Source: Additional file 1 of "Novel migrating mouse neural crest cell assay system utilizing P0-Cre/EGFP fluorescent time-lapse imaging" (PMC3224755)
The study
The authors genetically label mouse neural crest cells with EGFP, then film them in cultured embryos and on culture plates to measure their behaviour and test how candidate signals affect it.

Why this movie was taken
It is the basic example of the embryo culture system, with no bead or added factor described. An E9.5 P0-Cre/CAG-CAT-EGFP embryo is embedded in collagen gel in a chamber slide, covered with rat serum and mineral oil, and kept at 37°C under a fluorescence stereo microscope. Green is EGFP, switched on by Cre in cells of neural crest origin and their descendants; unlabelled tissue looks dark. Single panel, head region. The matching still figure labels the right and left first branchial arches, but the movie frames carry no labels, clock or scale bar. Images were taken every 20 min; the movie covers 11 h 20 min. The file holds many more frames than that interval implies, so frames may be repeated or blended.

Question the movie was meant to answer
Can individual EGFP-labelled cells be followed in a living cultured embryo, and how do they behave over time?

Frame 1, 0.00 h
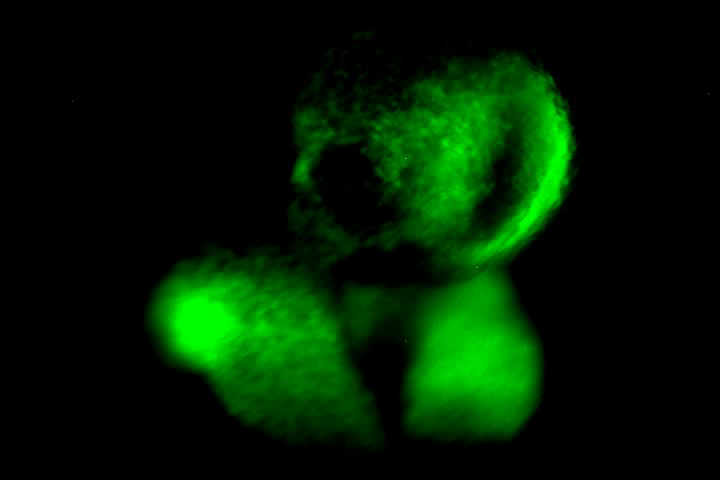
The system is the head of an E9.5 mouse embryo, where cranial neural crest is building the face. In mouse, these cells leave the neural folds and are already in the first-arch region by about E8.0 to E8.5 (PMC8126478), losing epithelial contacts and moving in streams under the surface ectoderm. Midbrain and anterior hindbrain crest fills the first branchial arches, the future jaws, while more anterior crest surrounds the eye and forms frontonasal mesenchyme; some crest cells also join placode cells in the trigeminal ganglion, which is a recognisable aggregate by E9.5 (PMC8126478). Cre recombination is permanent, so EGFP reports crest ancestry, not current migration. P0-Cre reaches hindbrain crest efficiently but midbrain crest less so (PMC6099459), so a dark area need not lack crest. The experiment asks whether single cells can be followed as they move, divide and rearrange in living tissue.

At the start, crest has already colonised the head. The paired first arches are packed with EGFP-positive cells on either side of an unlabelled gap, probably the midline around the primitive mouth. An intensely labelled mass lies at the outer end of one arch, possibly the trigeminal ganglion or simply thicker mesenchyme; its signal is saturated, so cell density there cannot be judged. Above, labelled mesenchyme surrounds dark areas that are probably unlabelled epithelium, such as optic or nasal tissue. It thins to a speckled network on one side, where individual cells should be easiest to follow; in the arches, overlapping cells blur together.

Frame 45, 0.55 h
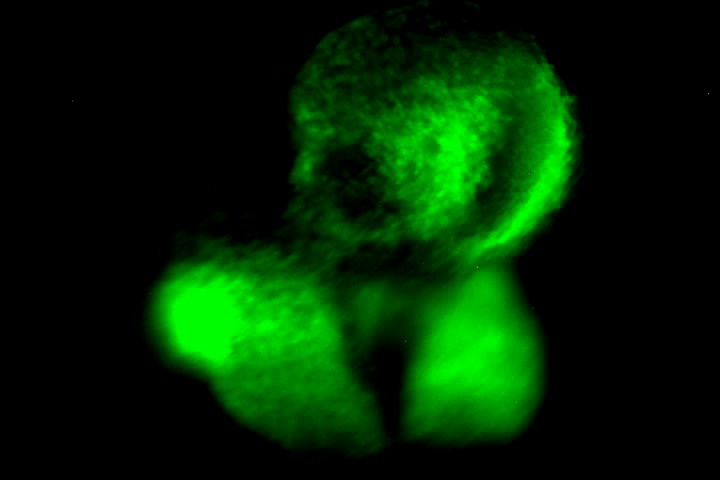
The crest-derived mesenchyme holds its overall arrangement while its EGFP signal jumps, mostly in one step between the first two recorded images. The upper head gains about a quarter in brightness at once and its faint network nearly doubles, whereas the opposite arch gains only about a tenth; later steps are small. The upper head also shifts about half a cell diameter crownward while the arches barely move. A change that sudden and uneven fits the embryo settling in the gel into better focus, and is too fast for cells to accumulate that much EGFP.

Faint labelled strands now cross the rounded dark area beside the bright mesenchyme, and the speckled network reaches over the crown. These cells appear across the area rather than advancing from its edge, and crest cells moving tens of micrometres per hour could cover only about one or two cell diameters in this time. Most were probably already there and became detectable. The arches keep their outlines and the midline gap stays open, so there is no clear sign of outgrowth or mass migration.

My earlier reading of the dark areas as unlabelled epithelium needs softening: the rounded one at least has sparse crest-derived cells over or within it. The deep cleft beside the outer rim remains largely dark.

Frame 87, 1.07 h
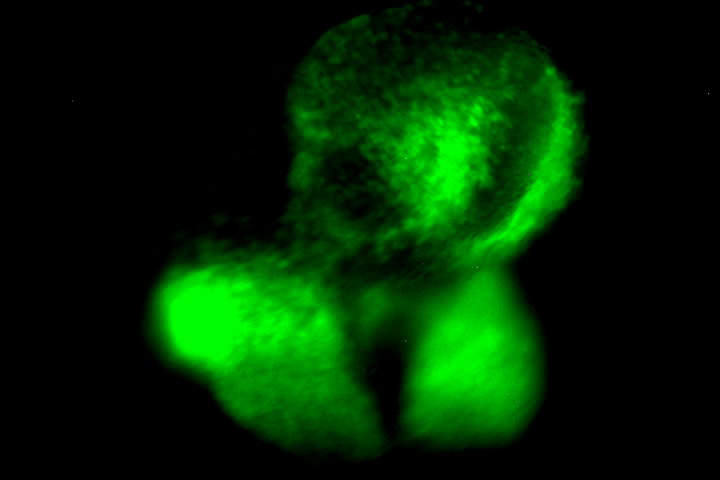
The crest-derived mesenchyme beside the cleft is changing locally while both first arches keep their outlines. Along its upper outer margin, a smooth sheet of EGFP signal breaks into bright, roughly cell-sized spots, and its edge with the cleft becomes more ragged. Labelled cells there may be shifting among neighbours as a loose mesenchyme, each protruding, adhering and pulling on the matrix. However, the spots emerge over only two successive images, and no cell can be traced from an earlier position, so cells coming into focus explain them at least as well. Rounding for division could also brighten a cell, but no daughter pairs are visible.

The outer rim broadens and bulges slightly outward as its sharp band softens. With the arches steady, the upper head is probably swelling or tilting, carrying its crest cells passively. The cleft does not fill, so there is still no evidence of directed invasion.

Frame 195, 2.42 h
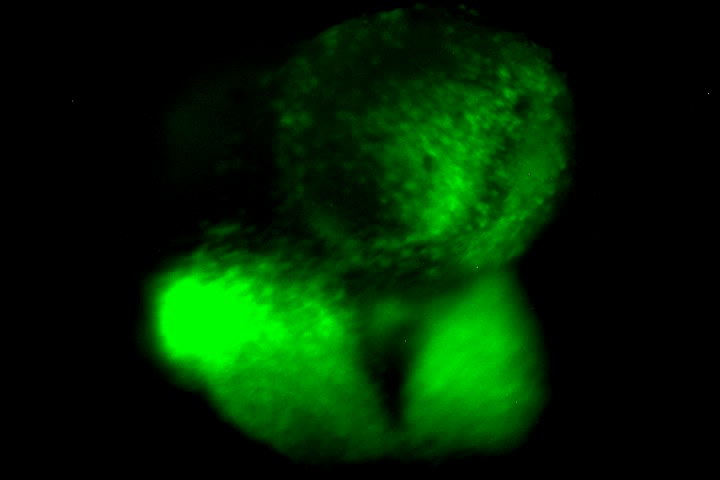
The crest-derived mesenchyme now occupies much of the cleft beside the outer rim, so my statement that it does not fill no longer holds. Over about 1.3 h the dark strip narrows gradually from both sides: the central mass frays into strands and cell-sized spots, the rim spreads inward, and separate EGFP-positive cells dot the space between. Active dispersal is plausible at this pace, since loosely attached crest cells crawl through matrix into open space, often helped by repulsion on contact.

The whole upper head dims at the same time, so tissue movement or loss of focus must contribute. The rim loses its sharp band and more than half its brightness, the fine network on the opposite side loses about half and gives way to scattered round spots, the rounded dark area loses its border, and the centre fades by about a fifth. The saturated core does not fade and the opposite arch loses only about a tenth, so general EGFP loss is unlikely. A faint haze appears beyond the upper head as the rim's edge retreats, and the lower outer flank of the brighter arch moves outward by about two cell diameters. Together these suggest the head is rolling or swelling, turning edge-on mesenchyme toward the viewer.

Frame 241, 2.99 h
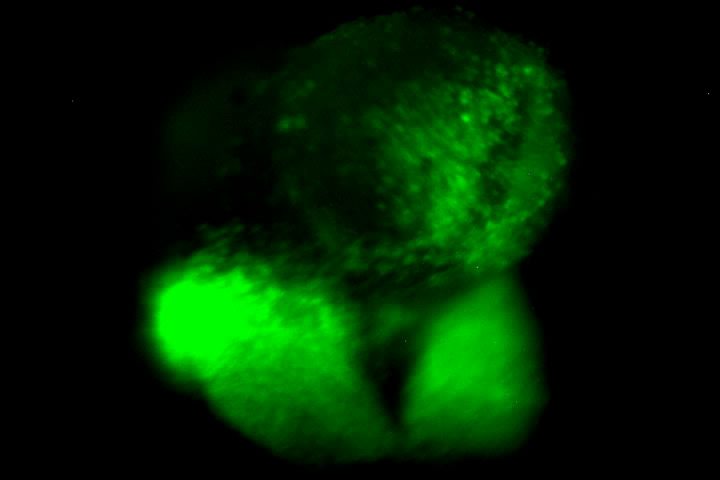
The crest-derived mesenchyme of the upper head keeps rearranging locally, but the cleft beside the outer rim does not keep filling. At its lower end, labelled cells now border a rounded dark pocket, while a dark strip persists above. Loose mesenchyme can open and close such gaps as cells shift contacts, so the pocket may be transient space, or perhaps an unlabelled structure such as a small vessel. My earlier picture of progressive dispersal into the cleft is therefore weakened.

Along the upper outer margin, several discrete, bright EGFP-positive cells emerge, mostly in the second half of the interval, as the speckled network on the opposite side fades. EGFP is typically stable for many hours, so this opposing change better fits continued tilting or a focus shift than gene switching or cell loss. Between head and arches, elongated cells become clearer and lie roughly parallel, suggesting aligned mesenchyme, but alignment alone does not show migration. The arches and midline gap hold their shape.

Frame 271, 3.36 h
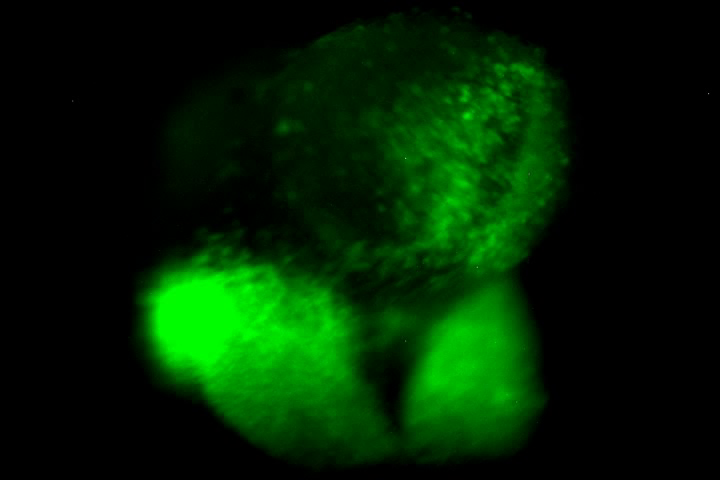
The crest-derived tissue at the outer end of the first arch now shows a compact, rounded core, while its inner shoulder, previously merged with the core, opens into a mesh of EGFP-positive strands. The change builds over two successive images, more strongly in the second, and no cells can be followed moving into the core. Crest and placode cells do coalesce into the trigeminal ganglion around this stage, so condensation is possible. However, the core is saturated, so a slight dimming or focus shift would shrink its apparent edge and reveal strands already there. The saturated area falls by about a tenth while the lower arch keeps its brightness, so dimming or defocus confined to the shoulder is enough to explain it.

In the upper head, the rounded pocket at the cleft's lower end loses its clear border and blends into a dark strip along the rim. That favours a transient gap in loose mesenchyme over a vessel, although tilting could also blur it.

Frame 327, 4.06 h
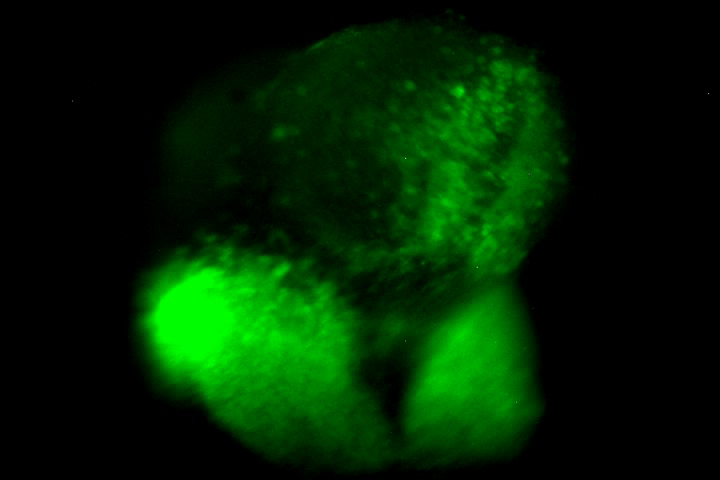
The crest-derived mesenchyme along the upper border of the brightly labelled first arch is loosening into individual cells. Its smooth shoulder frays first, then faint strands and a loop appear beyond it. One elongated EGFP-positive cell or small cluster brightens there over about half an hour, shifting slightly outward and ending with its long axis toward the gap between arch and head. Its position changes by little, so this could be a crest cell polarising and protruding, as migrating crest does, but tilt could also reveal it.

The saturated core keeps shrinking, by roughly a tenth to a fifth, mainly from its inner side, while its upper edge becomes angular. The arch's outer edge meanwhile shifts outward and the core does not draw in from all sides. Changing depth therefore explains its shrinkage better than ganglion condensation does.

In the upper head, labelled cells blur the cleft further, leaving scattered dark gaps, while separate bright cells on the dome drift toward the brighter arch's side. The surrounding mesenchyme shifts the same way, which suggests tissue carrying its cells along, with local rearrangement superimposed. Texture in the opposite arch slides away from the head as its centre dims, another sign of rotation. The midline gap remains open.

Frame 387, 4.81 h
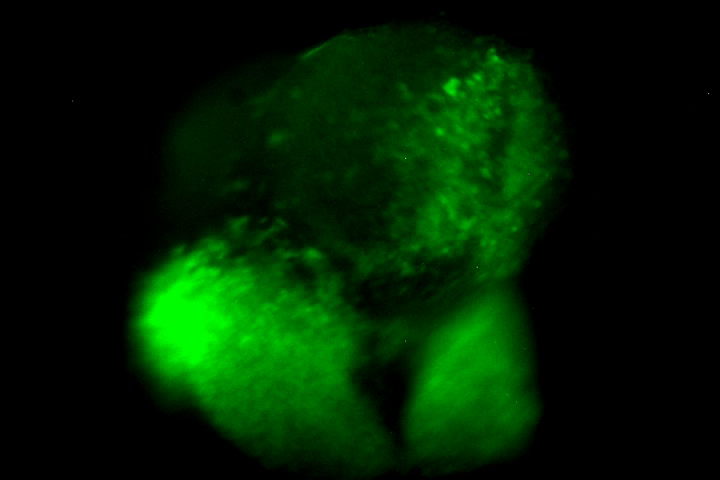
The crest-derived mesenchyme along the upper border of the brightly labelled arch opens further into a loose network. Strands that were faint sharpen into elongated EGFP-positive cells, and dark gaps widen between them and the denser arch. The fringe reaches roughly a cell length farther toward the upper head over about 45 minutes, a pace compatible with crest crawling, and uneven spacing suggests some cells are changing neighbours.

Tissue movement probably contributes, because the saturated core also shifts outward with the arch edge. The core shrinks mainly from its inner side as fringe cells sharpen, which fits a change in depth or angle better than cells leaving a ganglion.

My earlier hint of a polarising cell is weakened: that elongated cell loses its distinct form midway, while a bright spot appears nearer the midline, and I cannot establish they are the same cell.

In the upper head, several bright cells drift slightly together toward the brighter arch's side, again suggesting passive carriage; one becomes larger and lobed, without resolvable daughters.

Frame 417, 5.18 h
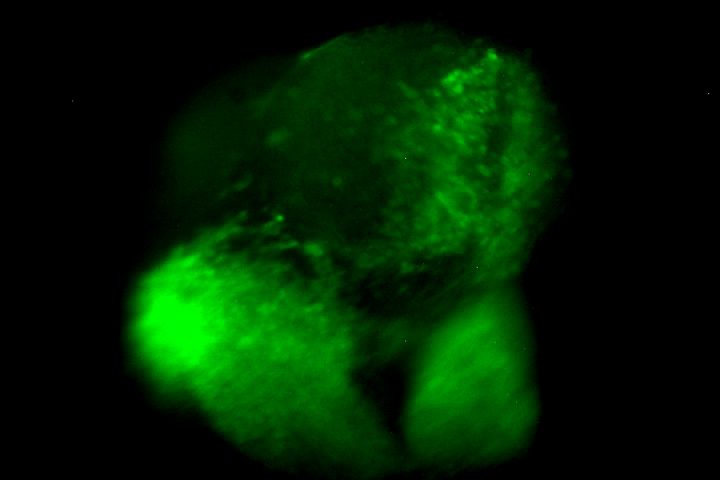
The crest-derived mesenchyme at the upper border of the brightly labelled arch now looks more aligned. Short, blurred pieces of the fringe become slender EGFP-positive strands, roughly parallel and slanting from the arch toward the upper head, with clear dark spaces between them. Crest cells could produce this by elongating along shared matrix or along one another. However, the strands gain little ground, and the arch's outer edge and saturated core bulge slightly outward, so tissue stretching or a better viewing angle may contribute.

At one strand's tip, a compact bright spot appears early and then stays nearly fixed. It is smaller than neighbouring cells, so a rounded cell or dying fragment is as plausible as a leading cell; no daughters appear.

On the upper head, the lobed cell I noted resolves into several adjacent spots, so it was probably a cluster rather than one enlarging cell. Lower down, curved strands outline a small loop more clearly, perhaps mesenchyme around an unlabelled vessel.

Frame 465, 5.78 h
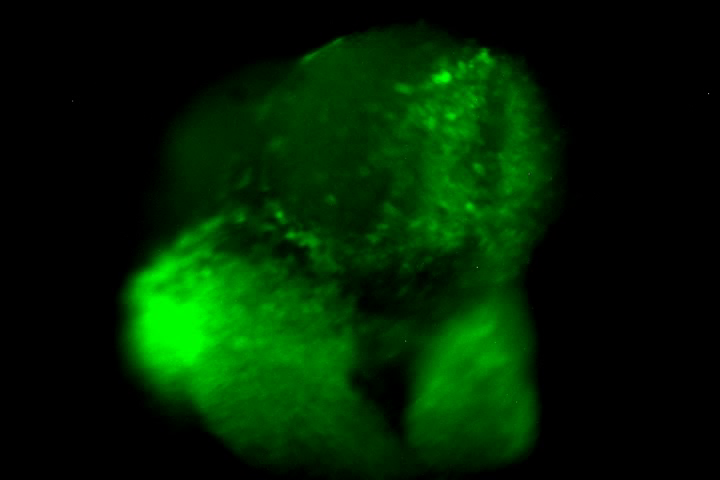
The crest-derived mesenchyme at the upper border of the brightly labelled arch reorganises from a fan of parallel strands into two margins around a dark gap. On the outer side, strands gather into a continuous band along the arch edge; on the midline side, separate EGFP-positive cells form an irregular chain. Crest cells could make this pattern by adhering to neighbours and pulling together, but the arch's outer shoulder also bulges and strands resolve within it while the saturated core below hardly changes, so tissue tilt or focus probably contributes.

The compact spot stays nearly fixed for most of the interval, then dims, lengthens and adjoins the chain. That makes a dying fragment less likely than a living cell or small cluster, though a neighbour coming into focus could mimic elongation.

In the upper head, several spots give way to one brighter patch, probably clustered or overlapping cells, as nearby cells again drift together. The small loop breaks into spots, weakening my vessel suggestion. Both arches otherwise hold their shape.

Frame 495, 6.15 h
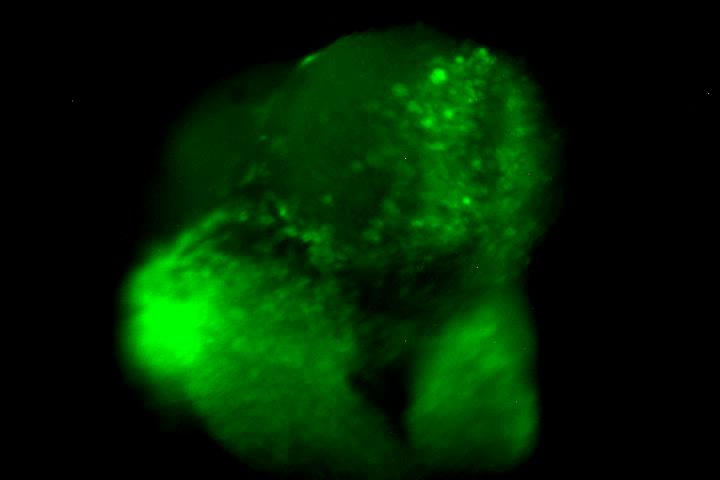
The crest-derived cells of the upper head lose their ragged, overlapping look and now appear as separate, rounded bodies. The bright patch I took for clustered cells contracts into one compact, smooth-edged spot, and several neighbours look rounder too, in two steps between successive images. Mitotic rounding could explain a few, but so many together is unlikely in an unsynchronised mesenchyme, and no daughter pairs appear. Loss of adhesion, early cell death under culture stress or a focus shift are all possible; whether the cells spread again or fragment would help decide.

At the upper border of the brightly labelled arch, the outer band draws out into a slender strand as the dark space beneath it clears, while the midline chain keeps its place but thins into fine links. Cells held together under tension could look like this. Nearby shoulder strands blur, although the saturated core keeps its size, so depth or tilt there may still be changing. Neither arch visibly grows.

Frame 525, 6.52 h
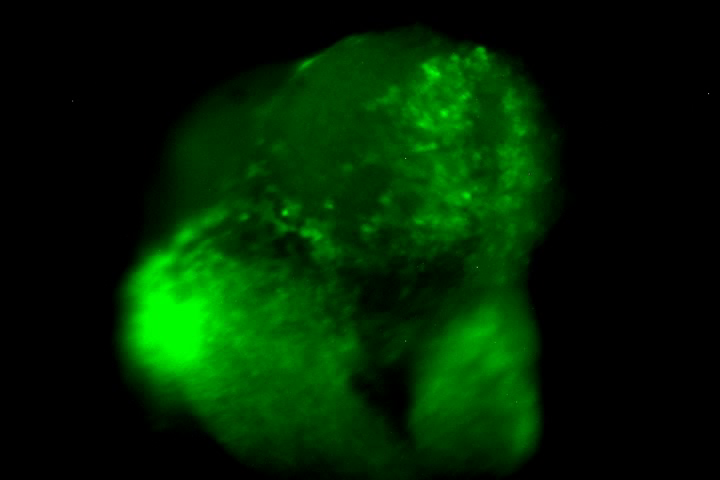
The crest-derived cells of the upper head lose the rounded look I described and again form an angular, interconnected mesenchyme. Little changes for the first ten minutes or so; then, in two steps, the compact bright spot becomes an uneven, angular patch, its neighbours blur into short links, and a small bar-like cell just below lengthens and slants. Living cells that re-extend protrusions could do this, which weakens early death, and the patch does not resolve into a clear daughter pair.

Focus is the simpler explanation, because EGFP-positive spots along the outer rim sharpen over the same period, and bright cells seen out of focus look like smooth discs. My earlier reading of widespread rounding was therefore probably overstated.

By the brightly labelled arch, the midline chain keeps its place but thickens, and compact spots brighten at and near its upper end, without traceable arrivals. The arches and midline gap hold their shape, so any rearrangement remains local.

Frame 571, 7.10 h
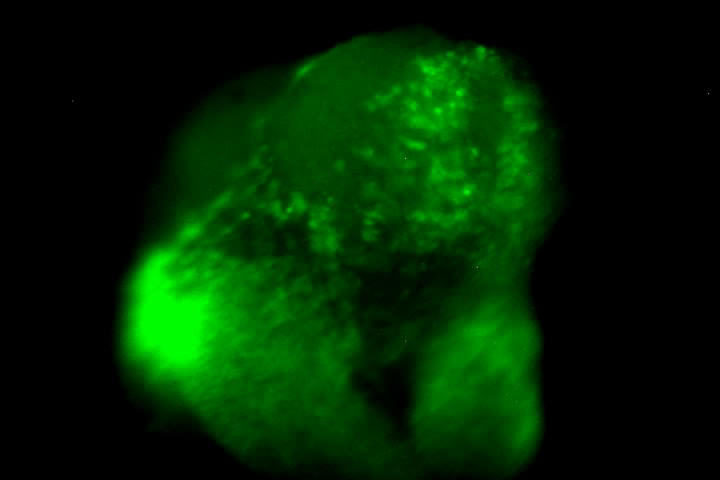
The crest-derived chain on the midline side of the dark gap separates into two groups, so its earlier continuity was temporary. The slanting link between them disappears between two successive images. The upper EGFP-positive cells stay as an irregular cluster while their brightest spot dims, and the lower cells become a compact, upright clump that then keeps its place. Crest cells could do this by releasing a contact, retracting and adhering more closely to remaining neighbours, though a link leaving focus would look similar.

Along the outer side of the gap, the strand straightens and, late in the interval, reaches farther toward the upper head. Cells elongating end to end or stretched by tissue tension are both plausible; no leading cell can be followed. The saturated core spreads up the arch's shoulder at the same time and upper-head cells brighten into short, bar-like shapes, so changing depth or signal probably contributes. The opposite arch brightens along its outer flank but not its centre, which suggests it is turning. Both arches hold their outlines, giving no evidence of growth.

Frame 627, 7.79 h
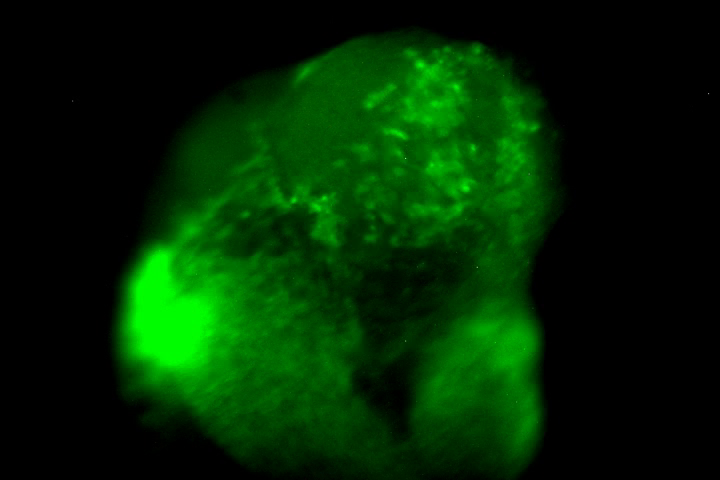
One crest-derived cell, or a tightly joined pair, now gives the best evidence so far for individual migration. The bar-like EGFP-positive body in the upper head stays recognisable throughout, moving roughly its own length toward the crown and the brighter arch's side in successive small steps. It travels approximately along its long axis, ending slender and slightly curved, as expected of a polarised cell. It moves three to five times as far as the elongated cluster ahead of it and the nearest bright cells, so tissue tilt alone cannot easily explain its advance. Sharper focus may account for part of its thinning.

By the brightly labelled arch, the two midline groups rejoin: a slanting link returns between two successive images, then bright spots sharpen near the junction. My earlier reading of contact release and retraction is therefore weakened, since a link passing out of and back into focus would also fit. The saturated core extends along the arch's outer edge, but saturation hides whether cells move there.

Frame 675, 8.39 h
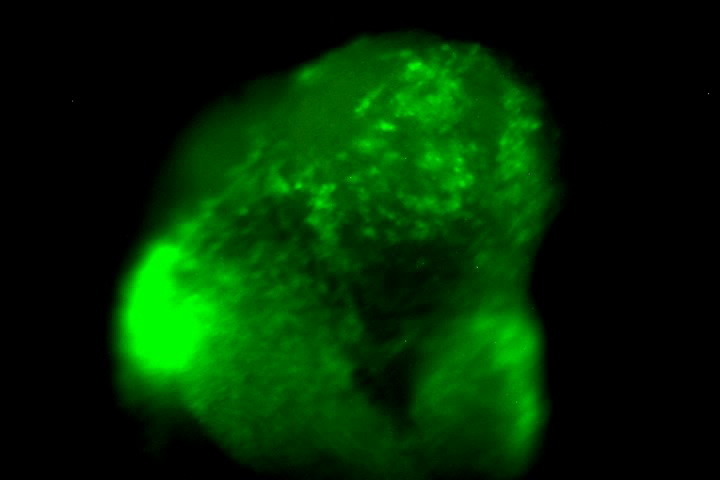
The crest-derived mesenchyme of the brightly labelled arch encroaches on the dark gap at its upper border, mostly in the second half of the interval. Short, slanting EGFP-positive strands sharpen along the gap's lower margin, blurring its boundary, and cell-like patches emerge at the inner notch of the saturated core as the core's inner bulge recedes. Crest cells dispersing into looser matrix could do this. However, the patches appear without traceable paths and detail sharpens across the arch together, so changing depth or focus probably explains much of it.

The midline group and the upper-head cells nearest it shift together toward the crown by about a cell length, while cells on the opposite rim barely move. The bar-like cell moves a little farther along its earlier course but shortens and becomes uneven, and the cluster ahead now drifts toward the brighter arch's side too. Tissue carriage therefore probably contributes to its travel now, without cancelling its earlier lead over its neighbours. The midline gap between the arches begins to fill from its lower end, and the opposite arch keeps brightening along its outer flank, so the arches are probably also turning or swelling.

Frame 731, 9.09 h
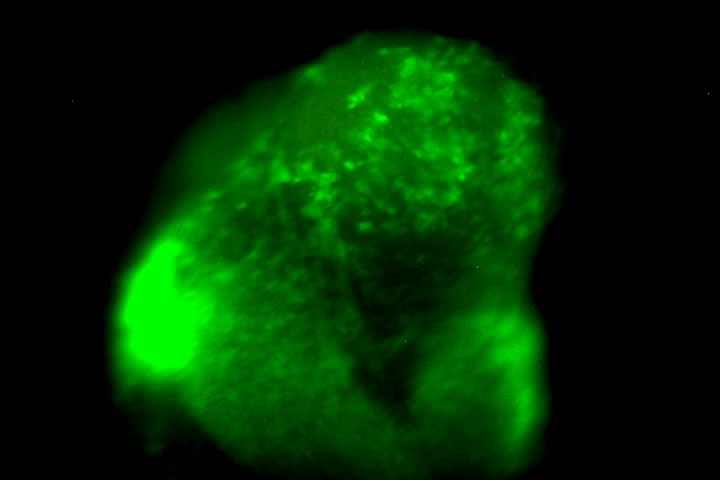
The crest-derived cells of the upper head drift together toward the crown while rearranging slightly within that movement. The bar-like EGFP-positive cell advances about half its length, but the patch below it and the midline group travel crownward by a similar distance, so its motion in this interval is explained mainly by tissue carriage rather than independent migration. The patch also closes on the bar-like cell until the two look like a short chain, and the elongated cluster ahead becomes shorter and thicker. Crest cells making contact and contracting could do this, but overlap at a changing angle would look similar.

Most of these shape changes come in the second half. Over the same period a compact spot brightens at the lower edge of the upper-head mesenchyme, without a clear path, and could be a rounded cell or one entering focus. Faint strands make the gap above the brightly labelled arch less distinct as its core's outline shifts slightly, again favouring depth or tilt. The midline gap keeps filling from its lower end, losing about a quarter of its dark area, while the opposite arch brightens along its outer flank and not in its centre. Growth or swelling could bring the arch tips together, but rotation would produce both changes.

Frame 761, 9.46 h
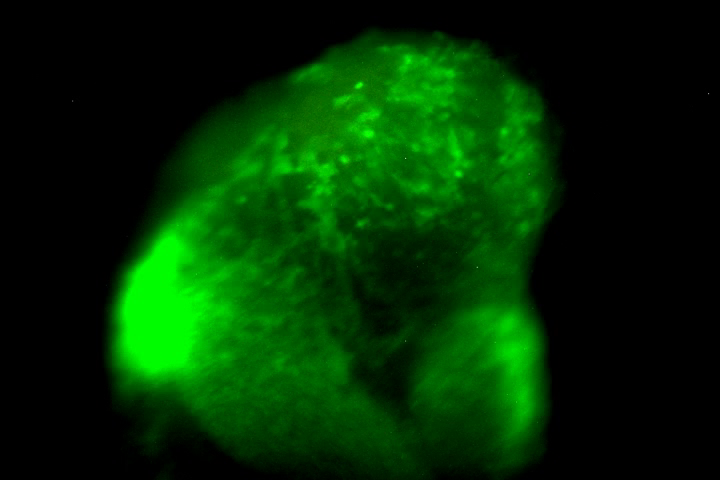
The elongated body near the crown, ahead of the bar-like cell, now looks like two or more crest-derived cells parting. In the first new image, a compact, bright EGFP-positive spot appears at its crownward end, still touching a dimmer, forked, slanting bar; in the next, a dark space lies between them. A tight cluster loosening, as crest cells do when they break contact, is the best guess. Division is possible, but the products are unequal and no rounded mother cell came first; a second cell entering focus could also contribute. The bar-like cell I followed earlier is a different body: it stays behind, then broadens and shifts toward the brighter arch's side while the patch below it rounds up into a bright spot. The cells drift crownward together, so some movement remains shared.

Beside the gap above the brightly labelled arch, the midline group thickens into a column, and in the second half a thin strand joins it to the arch mesenchyme. Cells could be bridging the space by extending protrusions, but a curved strand nearby appears and fades, and strands sharpen widely, so depth changes probably contribute. Both arches keep their overall shape.

